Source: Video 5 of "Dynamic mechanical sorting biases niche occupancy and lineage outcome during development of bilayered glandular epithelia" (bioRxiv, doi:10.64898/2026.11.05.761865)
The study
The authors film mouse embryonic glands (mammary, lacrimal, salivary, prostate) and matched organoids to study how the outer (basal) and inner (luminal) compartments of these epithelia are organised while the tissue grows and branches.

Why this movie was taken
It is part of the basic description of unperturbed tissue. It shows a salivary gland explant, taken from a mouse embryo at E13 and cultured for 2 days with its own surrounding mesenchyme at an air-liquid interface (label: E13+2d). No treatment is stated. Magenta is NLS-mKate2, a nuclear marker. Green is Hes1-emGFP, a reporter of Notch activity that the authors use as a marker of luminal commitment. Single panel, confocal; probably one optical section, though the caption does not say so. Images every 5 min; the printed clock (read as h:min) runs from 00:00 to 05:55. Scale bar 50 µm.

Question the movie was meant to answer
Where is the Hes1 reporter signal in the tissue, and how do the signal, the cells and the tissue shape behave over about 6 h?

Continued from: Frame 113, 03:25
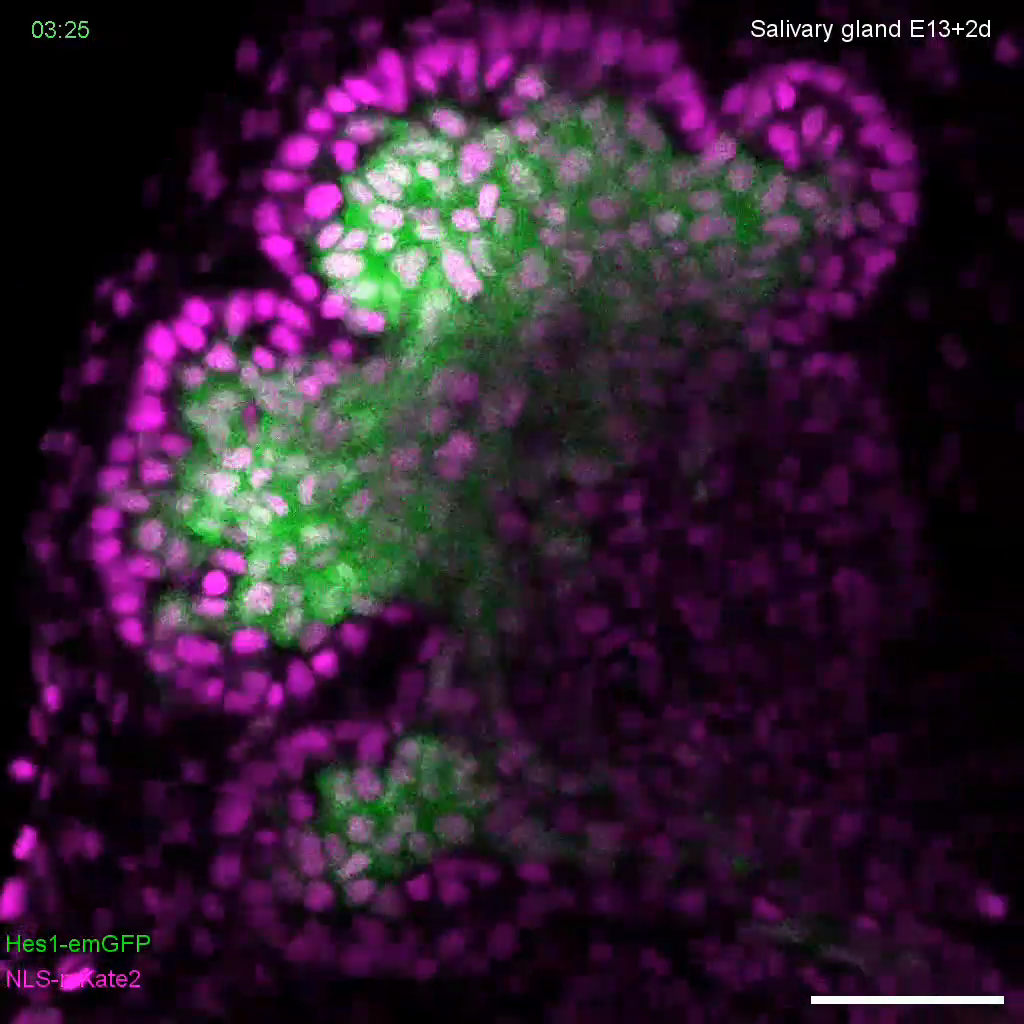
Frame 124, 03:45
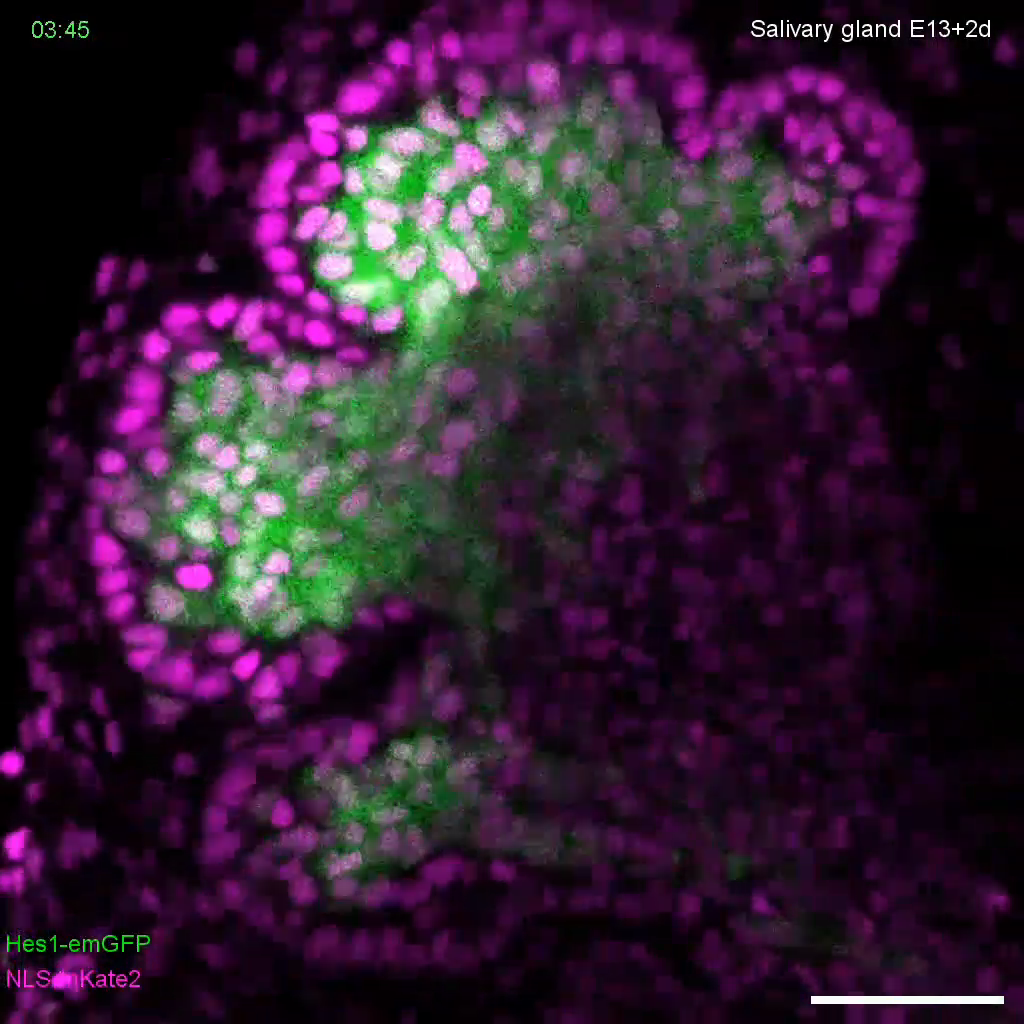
The probable daughter of the basal cell that divided inside the lower lobe now heads back outward. Its bright, Hes1-low nucleus leaves the Hes1 border after 03:30 and travels about 5 µm toward the basal row by 03:45, changing from round to oval. It gains no visible reporter and remains short of the row. Inner position beside reporter-positive cells has so far not fixed its identity.

The basal sheet extends further inward along the main cleft, lengthening the Hes1-free fold from about 39 to 43 µm. At 03:25 the lower lobe's cleft-side wall curled back into its own lobe; by 03:45 this curl has opened step by step into a crowded band, two or more nuclei thick, reaching toward the neck beside the upper lobe's wall. Basal cells probably slide along the fold. Hes1-positive cells still bridge the lobes beneath the tip.

In the upper lobe's row above the main cleft, mKate2 turns diffuse at about 03:30–03:40, probably another division within the sheet. The inward-lying Hes1-low nucleus beside it dims and can no longer be identified. At the lower lobe's crown, one elongated nucleus within the row carries faint reporter, unlike its neighbours.

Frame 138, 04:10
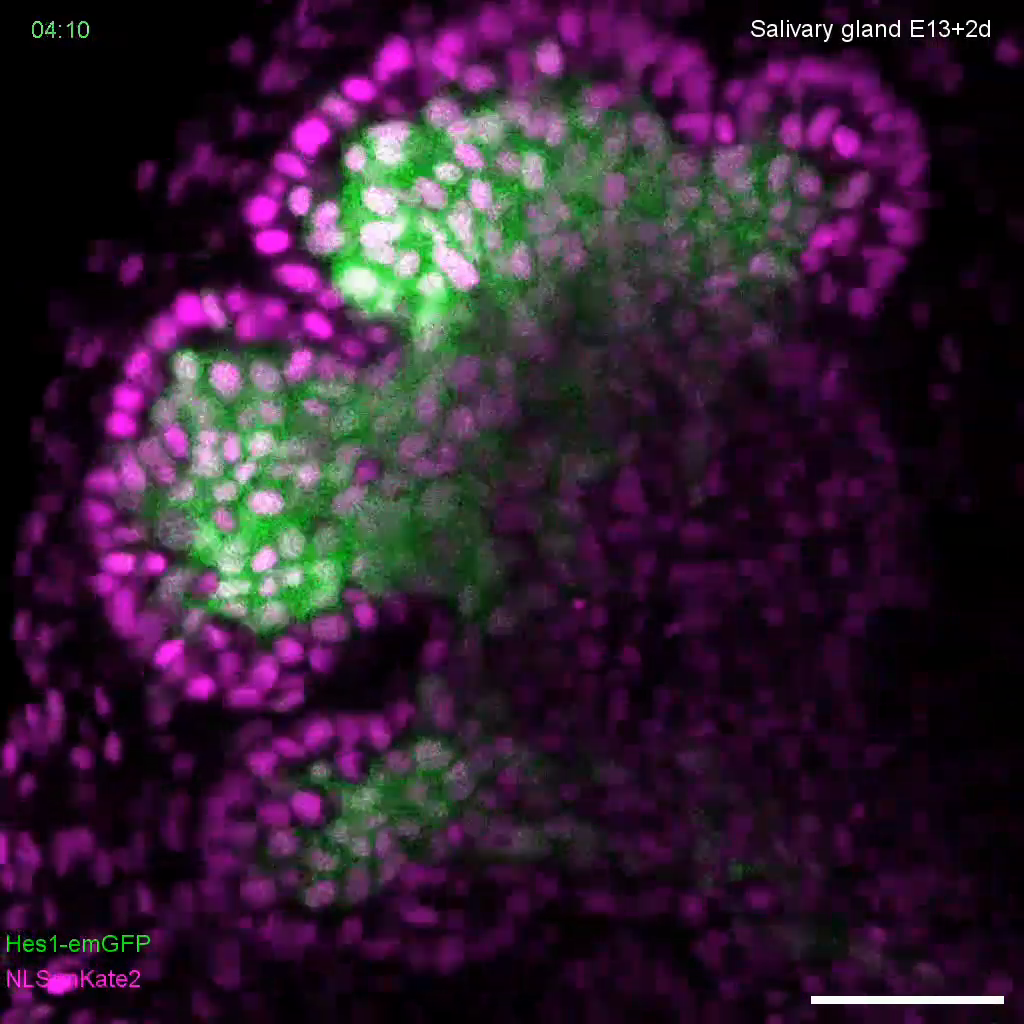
A Hes1-low cell returns to the basal sheet. The bright nucleus that had been moving outward in the lower lobe is still followed at 03:50, reaches the inner face of the row at about 04:00 and by 04:10 lies against a row nucleus, having covered about 14 µm in 40 minutes without gaining reporter. If it is a daughter of the cell that left the row at 01:45–02:05, the basal lineage has gone in, divided and come back out, as the authors' annotated close-up of this gland (Video S7) also marks. Contact with the basement membrane cannot be seen.

The lower lobe's wall along the main cleft reorganises from a crowded band toward a single row by about 03:55, consistent with cells intercalating; the cleft barely deepens. A nucleus-poor, Hes1-low strip, probably basal-cell cytoplasm, separates it from the inner cells. Within the wall, compact nuclei give way to diffuse mKate2 by 04:05–04:10, probably mitosis in the sheet itself.

At this lobe's crown, a slender nucleus within the basal row becomes clear at 04:05–04:10 and carries about half the reporter of inner cells: an exception to the row's Hes1-low state.

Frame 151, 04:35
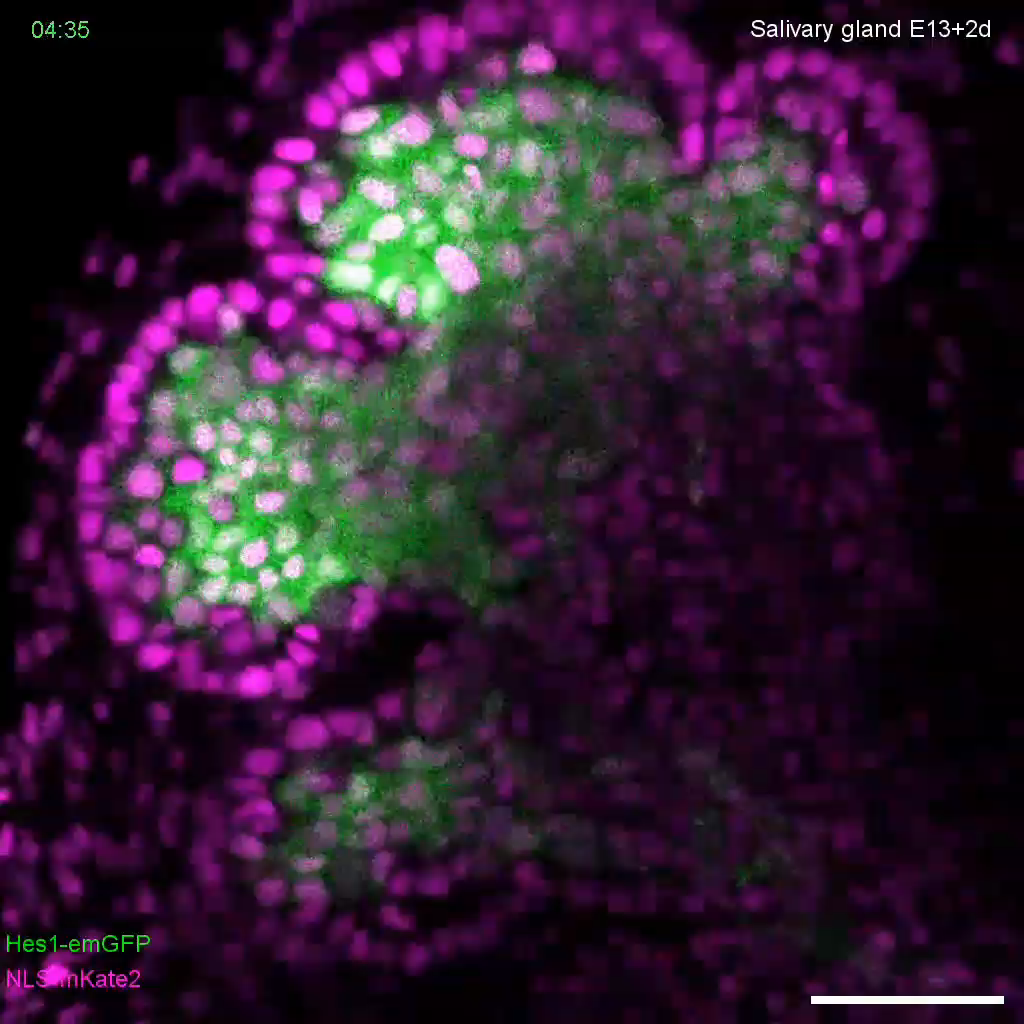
A cell with rising reporter begins to leave the basal row, while an inner cell divides. At the lower lobe's crown, the slender nucleus between basal neighbours brightens from about half the inner-cell reporter level at 04:10 to nearly that level by 04:20–04:25, then moves just beneath the row by 04:35 as other nuclei close over it. Reporter rises relative to mKate2, so the gain is not brightness alone, but entry into the optical plane could mimic induction. Here reporter precedes inward movement. Nearby, a Hes1-low nucleus travels about 9 µm along the Hes1 border without visible gain, so the order of movement and reporter may vary.

Just under this crown, a compact reporter-positive nucleus is replaced at 04:25 by a rounded area about 9 µm across, persisting at 04:35: mKate2 falls by 40% while reporter is unchanged, fitting nuclear envelope breakdown in a Notch-reporting cell. In the upper lobe near the main cleft, a bright reporter-positive nucleus enlarges, perhaps approaching mitosis.

The main cleft's Hes1-free fold reaches about 50 µm by 04:15, then holds, as its wall becomes crowded again. The second cleft deepens by about 6 µm, lined by two basal walls.

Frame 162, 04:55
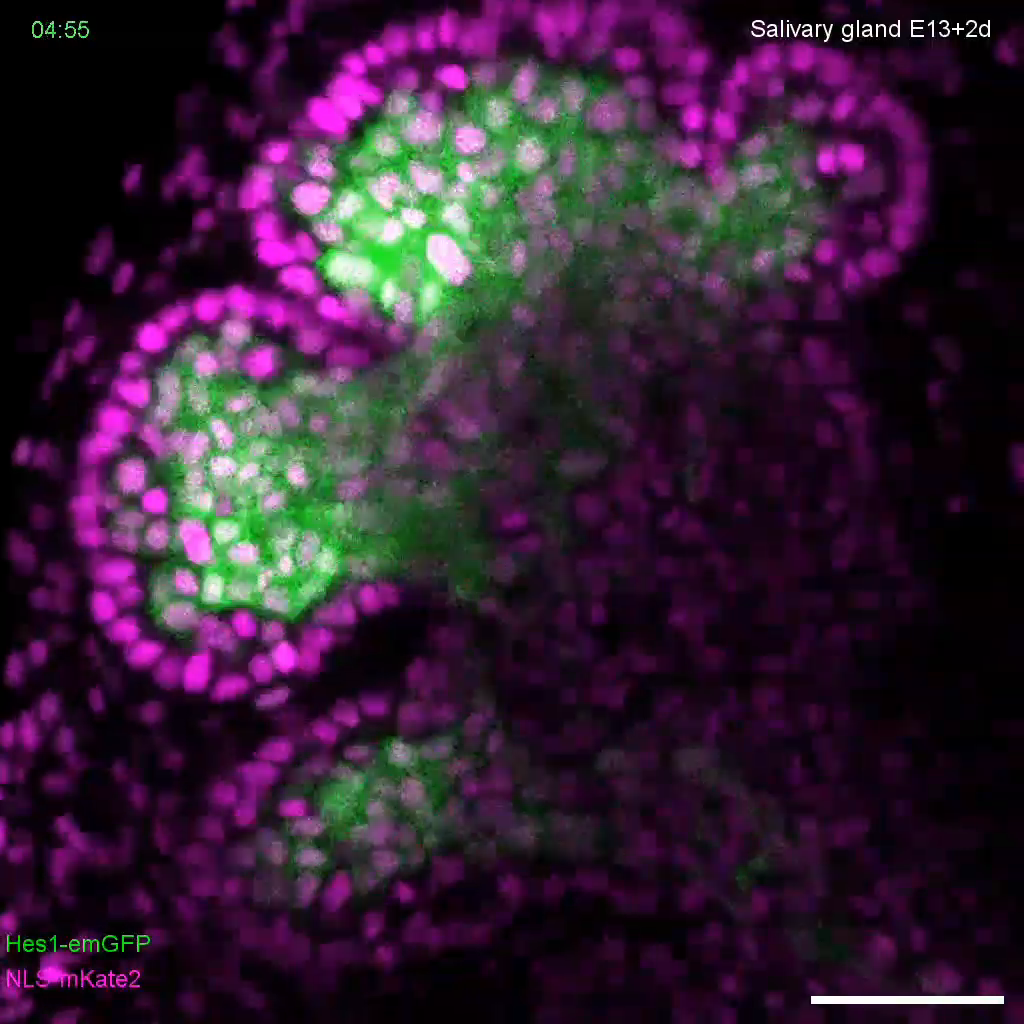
Basal cells are dividing within the outer sheet while the sheet stays mostly one nucleus thick. In the lower lobe's outer row, on the side away from the main cleft, mKate2 forms a broad, diffuse patch at about 04:35–04:45. By 04:50–04:55 compact nuclei lie in single file there, fitting mitosis and reinsertion within the layer, though the daughters are not traced. The main cleft's wall also returns from a crowded band toward one row, and its fold lengthens slightly to about 54 µm.

The reporter-positive crown nucleus shifts inward by about 4 µm and now borders the Hes1 domain beneath a closed basal row, its reporter holding near the inner-cell level. Since it stood within the row at 04:10, this is the clearest basal-to-inner transfer so far: the cell joins the inner compartment with its reporter already on. What is not shown is whether it ever touched the basement membrane.

The diffuse Hes1-positive area beneath it has given way to compact nuclei by 04:45–04:50, as expected after mitosis. The enlarged upper-lobe nucleus remains compact and bright, so its suspected approach to division gains no support.

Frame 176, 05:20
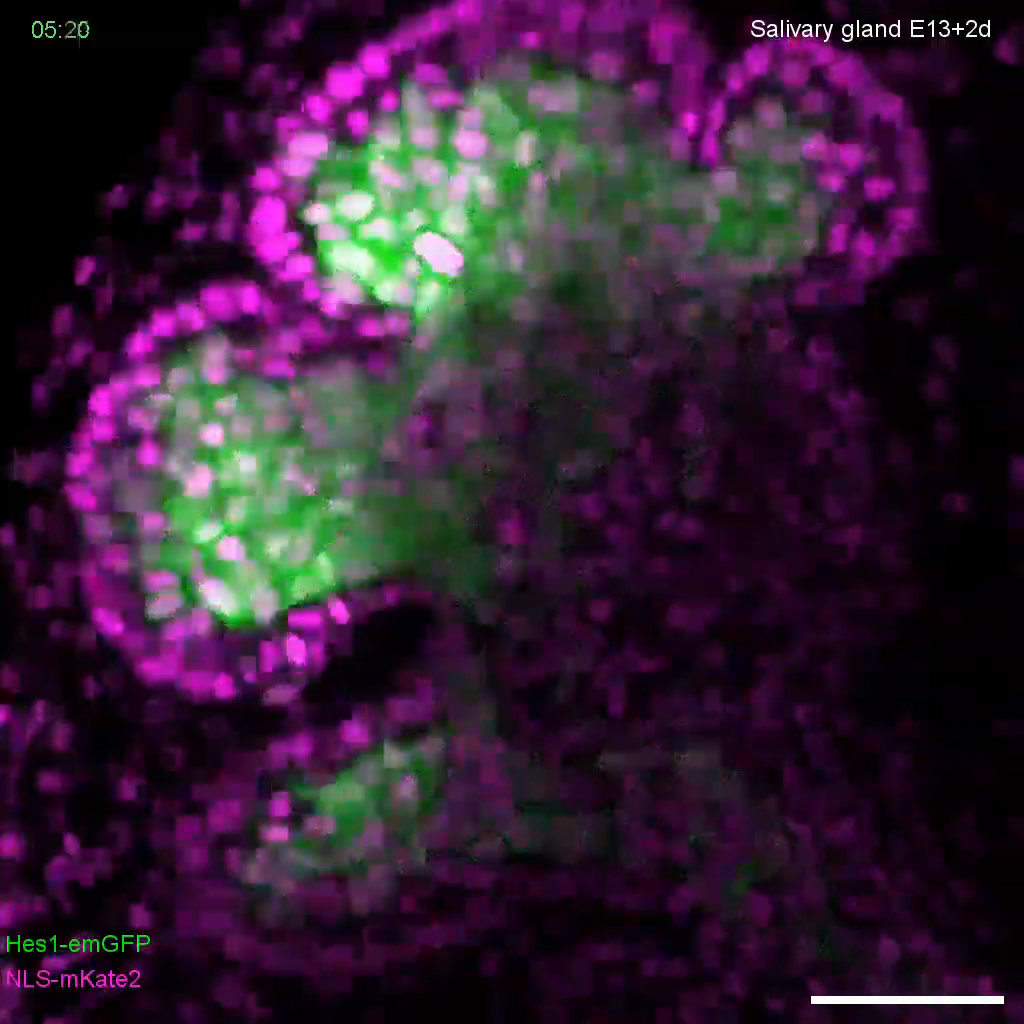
The epithelium holds its architecture over this interval, with both clefts at about the same depth and the Hes1 reporter still largely confined to inner cells. Growth of the lobes is therefore not converted into deeper folds at every moment.

Division probably continues. In the lower lobe's outer flank, just inside the basal row, a compact nucleus with about half the inner-cell reporter level is replaced at 05:00 by a rounded area of dim mKate2 roughly 10 µm across, its reporter little changed, as expected if the nuclear envelope has broken down. In the basal row itself, on the side away from the main cleft, a broad Hes1-low patch also turns diffuse at 05:00. Image compression blurs nuclei after 05:00, so neither outcome can be read.

The reporter-positive crown nucleus can be followed to about 05:10, when it lies a few micrometres deeper, inside the edge of the Hes1 domain and beneath an unbroken basal row, supporting its incorporation into the inner compartment. The upper lobe's enlarged, bright Hes1-positive nucleus turns slightly but stays compact, so the earlier suggestion that it was approaching mitosis now looks unlikely.

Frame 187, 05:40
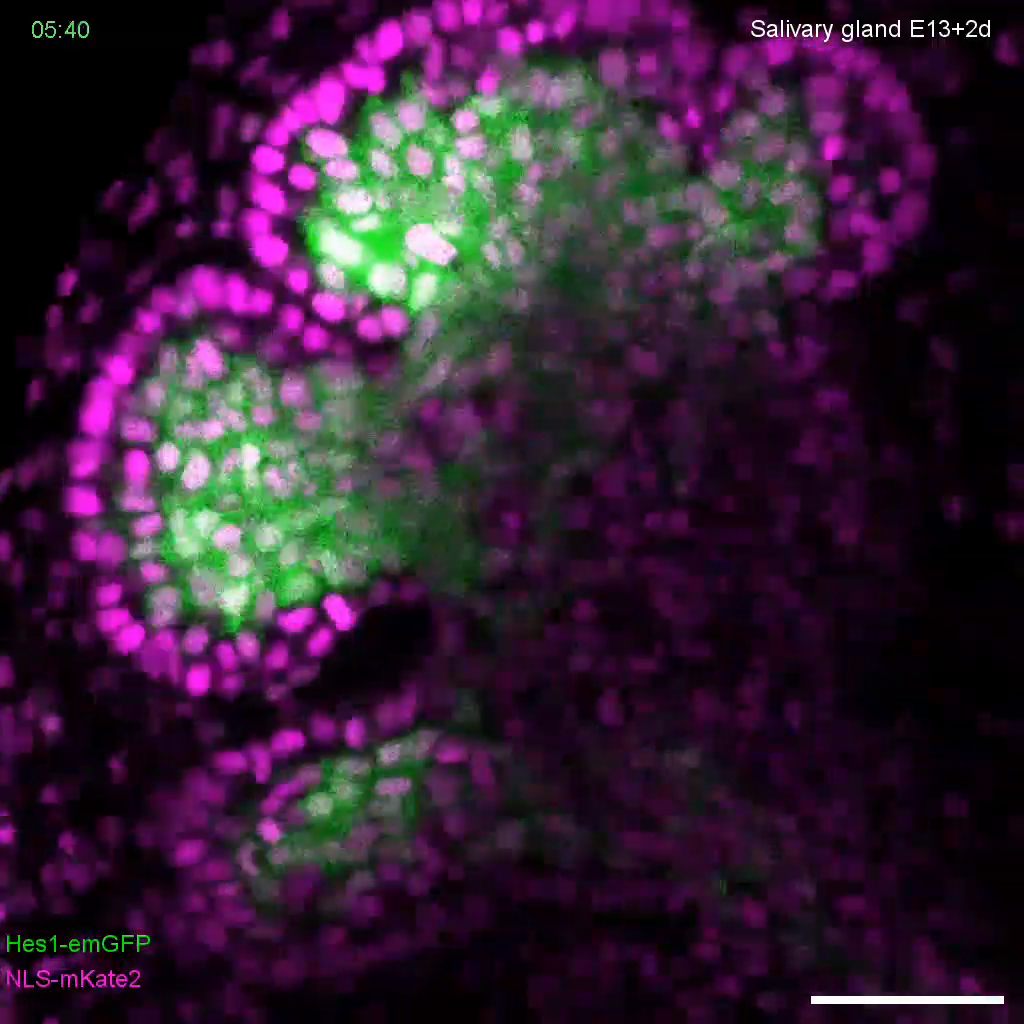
The outer flank of the lower lobe now holds an inner tier of cells between its basal row and the reporter-positive core. The dim mKate2 area of 05:00–05:20 gives way by 05:30 to compact nuclei stacked just inside the row. One has almost no reporter and another an intermediate level. The dividing cell carried intermediate reporter, so the Hes1-low nucleus may not be its daughter but a neighbour; as compression also clears here, the lineage is unproven. Contact with the core has not visibly induced the Hes1-low nucleus.

The diffuse patch seen in the basal row at 05:00, away from the main cleft, resolves into compact nuclei by about 05:30. A new dim patch in the same stretch at 05:40 may mark another division within the sheet.

The main cleft holds its depth as basal nuclei resolve into a clear row along the upper lobe's wall. The second cleft's notch looks filled by nuclei, but the Hes1-free fold there lengthens from about 22 to 27 µm, so its walls are probably pressing together rather than the cleft being lost. The bright Hes1-positive nucleus near the main cleft stays compact, giving no sign of division.

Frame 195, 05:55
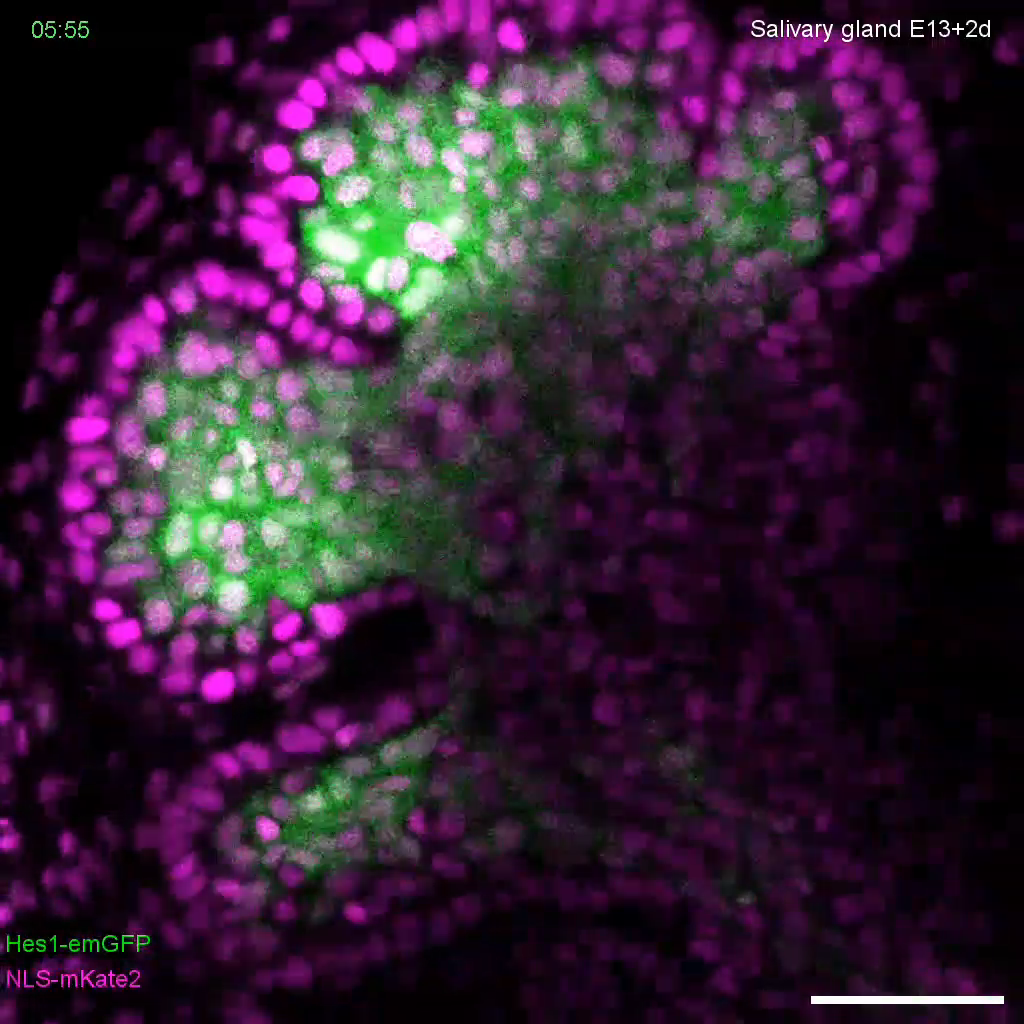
The epithelium ends the movie with its two compartments intact and its basal sheet still rearranging. Along the main cleft, the lower lobe's wall resolves into a nearly single file of nuclei reaching the tip opposite the upper lobe's wall, again without clear deepening. The second cleft's two basal rows become distinct again as the bud beyond it sharpens, confirming that its walls had not fused.

The dim mKate2 patch in the lower lobe's basal row, away from the main cleft, gives way to compact nuclei by 05:50, as expected after mitosis. Another diffuse area in this row, nearer the main cleft, is clear at 05:45 and is becoming brighter and more compact by 05:55, possibly the next division.

On the outer flank, the bright Hes1-low inner nucleus vanishes abruptly at 05:45, while the nucleus beside it keeps its intermediate reporter. The loss is probably movement out of plane rather than Notch induction. Over nearly six hours, Hes1 stays largely in inner cells even as single cells cross the border, and both clefts deepen: the main Hes1-free fold from about 22 to 55 µm, the second from about 9 to 28 µm.

